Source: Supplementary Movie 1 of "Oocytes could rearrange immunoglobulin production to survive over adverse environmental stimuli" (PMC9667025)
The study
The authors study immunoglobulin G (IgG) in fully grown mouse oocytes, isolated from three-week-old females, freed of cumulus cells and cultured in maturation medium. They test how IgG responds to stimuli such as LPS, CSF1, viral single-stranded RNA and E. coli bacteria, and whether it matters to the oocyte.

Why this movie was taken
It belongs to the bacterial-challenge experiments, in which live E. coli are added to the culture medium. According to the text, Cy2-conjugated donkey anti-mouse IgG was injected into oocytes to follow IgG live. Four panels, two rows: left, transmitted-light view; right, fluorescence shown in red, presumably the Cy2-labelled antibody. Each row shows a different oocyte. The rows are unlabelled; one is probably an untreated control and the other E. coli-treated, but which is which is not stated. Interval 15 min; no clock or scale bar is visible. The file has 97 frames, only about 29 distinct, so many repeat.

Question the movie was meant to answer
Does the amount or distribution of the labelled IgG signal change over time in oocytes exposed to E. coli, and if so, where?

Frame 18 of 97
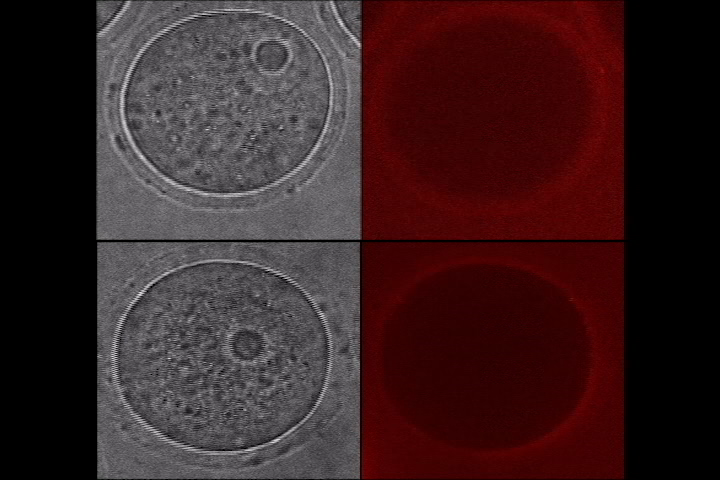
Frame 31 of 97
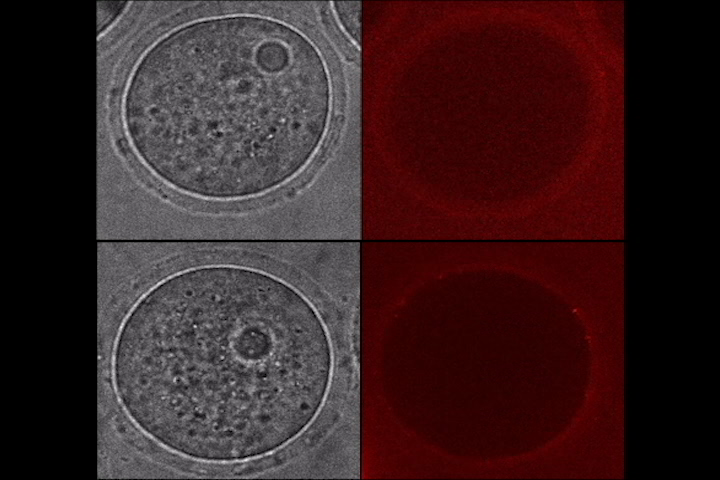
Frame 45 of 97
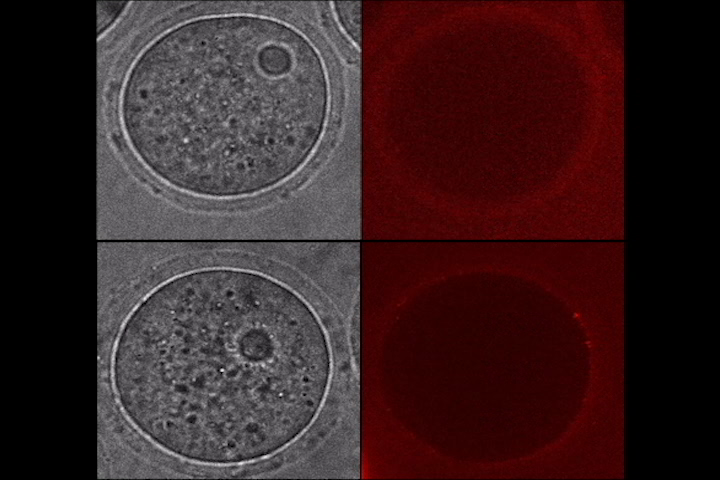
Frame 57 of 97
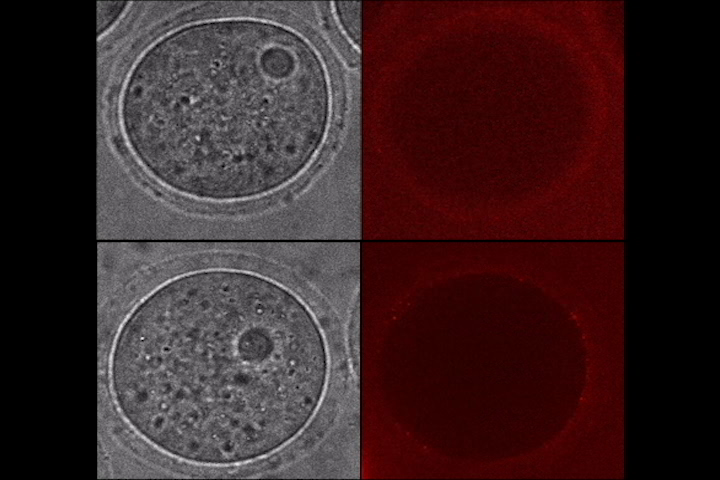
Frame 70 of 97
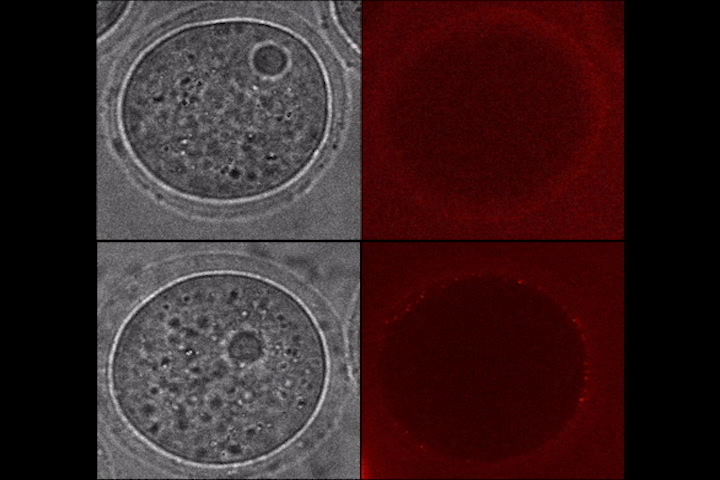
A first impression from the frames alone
Tracer clusters appear one region at a time, starting at one shoulder, instead of all around the surface together. Seen: the first point appears on the shoulder nearest the nucleolus (about frames 17-20). A cluster builds there by frames 31-45, faint points appear on the opposite shoulder, and the crown and flank fill from about frame 57 to 77. The upper oocyte forms no such series. Known: antibody or bacterial products spread through the medium would be expected to reach the whole oolemma fairly evenly. Inference: a regional start suggests local seeding. Candidates are the injection wound, cortex near the nucleus, stumps of the transzonal projections that once joined cumulus cells to the oolemma, or local bacterial contact. The question asked where the label goes, but the order of sites is not explained by the background.

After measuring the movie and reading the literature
Antibody dots brighten unevenly around one egg
In the one mouse egg filmed with bacteria, fluorescent dots at the egg margin were brightest on one side for about three hours before other sides caught up, but a faint dot had appeared on the opposite side almost as early, and a shifting focal plane means a true region-by-region spread cannot be shown.

The deciding tests cannot be run: there is one treated oocyte, one optical section and no other movie. No z-stack, injection site, actin or bacterial label is available.

The dots are real. In the lower oocyte, matched to the E. coli row of Figure 7H, points build up at the egg margin over about 5.5 h. Using equal angular windows, 12 of 30 pass a persistence test, against 1 of 30 in the control and 0-1 of 30 on rings inside and outside the margin. Moderately bright test dots were always recovered in the control panel, faint ones mostly not.

The reader is right about the bright dots. The right shoulder is first, at frame 19, followed by left shoulder (49), flank (54), crown (57) and further left (70). The right quadrant holds 66-91% of above-noise contrast up to frame 45, falling to 20% by frame 96. This supports an uneven start.

The stricter claim, one region at a time from one shoulder, does not hold up. At low thresholds the left shoulder starts at frame 15, the same time point as the right, and amplified frames show points on separate sides by frame 24. My counter-evidence also has limits: the left signal dips at frame 19, and the early lower-left and flank signals depend on window or threshold. Onsets are not clustered among neighbours (p=0.93), but with 12 windows this is a weak test.

Focus is a serious confounder. In both oocytes the dark disc shrinks against the bright-field outline, and in the treated one its edge softens. Inferred geometrically, the section moves up to 0.3 radius. Four sites stayed bright while it moved only 0.05-0.08 radius, so drift could have brought them in. One site lasted 4 h across 0.14 radius, which drift explains less well.

My best reading is scattered fixed foci of unequal onset and brightness in one drifting section (about 55%), with drift alone at 25% and regional seeding at 15%. Seeding by wound, nucleus, projection stumps or bacteria is untested. The nucleolus wanders from 15 to 49 degrees.

The paper reports and counts the dots and says they increase across the whole membrane, without mapping their order. External puncta at granule release are known in activated eggs. Ooplasm darker than medium, with a bright outer rim, makes it uncertain that the dots are injected label; that is inference. What is left as new is the angular order in one oocyte, which is of low interest until repeated in full stacks.

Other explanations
1. Focus drift alone brings in points that were already there. For: shrinkage and softening; while four sites were bright for 2-2.75 h the implied section move was only 0.05-0.08 radius, so axial blur could keep a point in view. Against: the first right site stayed bright for 4 h across an implied 0.14 radius, and sites brighten in place. About 25%; not excluded.

2. True regional seeding (injection wound, nuclear-side cortex, projection stumps, bacterial contact). For: right quadrant 66-91% of contrast to frame 45; nucleolus side. Against: left shoulder weakly present at the same time point, no clustering of onsets, nucleolus wanders. No candidate is labelled. About 15%.

3. Noise or compression. Against: inner and outer rings and control give 0-1 of 30 windows, spike-in works. Under 5%.

What the dots are is a separate untested question. Ooplasm (49) is darker than medium (68), with a bright outer rim at frame 1, odd for an injected label. Label in the medium, serum or antibody aggregates, or labelled exocytosed material compete with secreted IgG.

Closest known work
PMC9667025 (source, opened): same dots, rise in number over 6 h, apparently the same oocyte in Figure 7H. Left as new: only the angular order in this one oocyte.

PMC6310882 (passages opened): lectin in the medium marks punctate 'exudate dots' outside activated metaphase II mouse eggs as cortical granules release. Same: stimulus, external puncta at the egg surface. Differs: stage, label, strontium, no bacteria, no regional order in the passages read.

PMC6531442 (passages opened): local clearing of cortical actin at granule release in eggs; patchiness only.
PMC6362238 (passages opened): cumulus projections, 9 connected per cell; bears only on the stump idea.
PMC5187413 (search abstract only): granule transport.
The search for IgG aggregates with bacteria in oocytes gave only the source as relevant.

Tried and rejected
First ellipse fit ran into the black border and was discarded. Blob detection counted the smooth early rim as dots, giving false tracks from frame 1 and an uninformative clustering test (p=0.20); replaced by contrast along the rim after one failed script. Hand-chosen angular sites overstated early lower-left and flank foci; fixed windows replaced them. Early rim brightness did not predict first sites: brightest at 270-360 deg, first dots elsewhere. My earlier verdict of artefact is withdrawn: drift is a plausible confounder, not a proven cause.

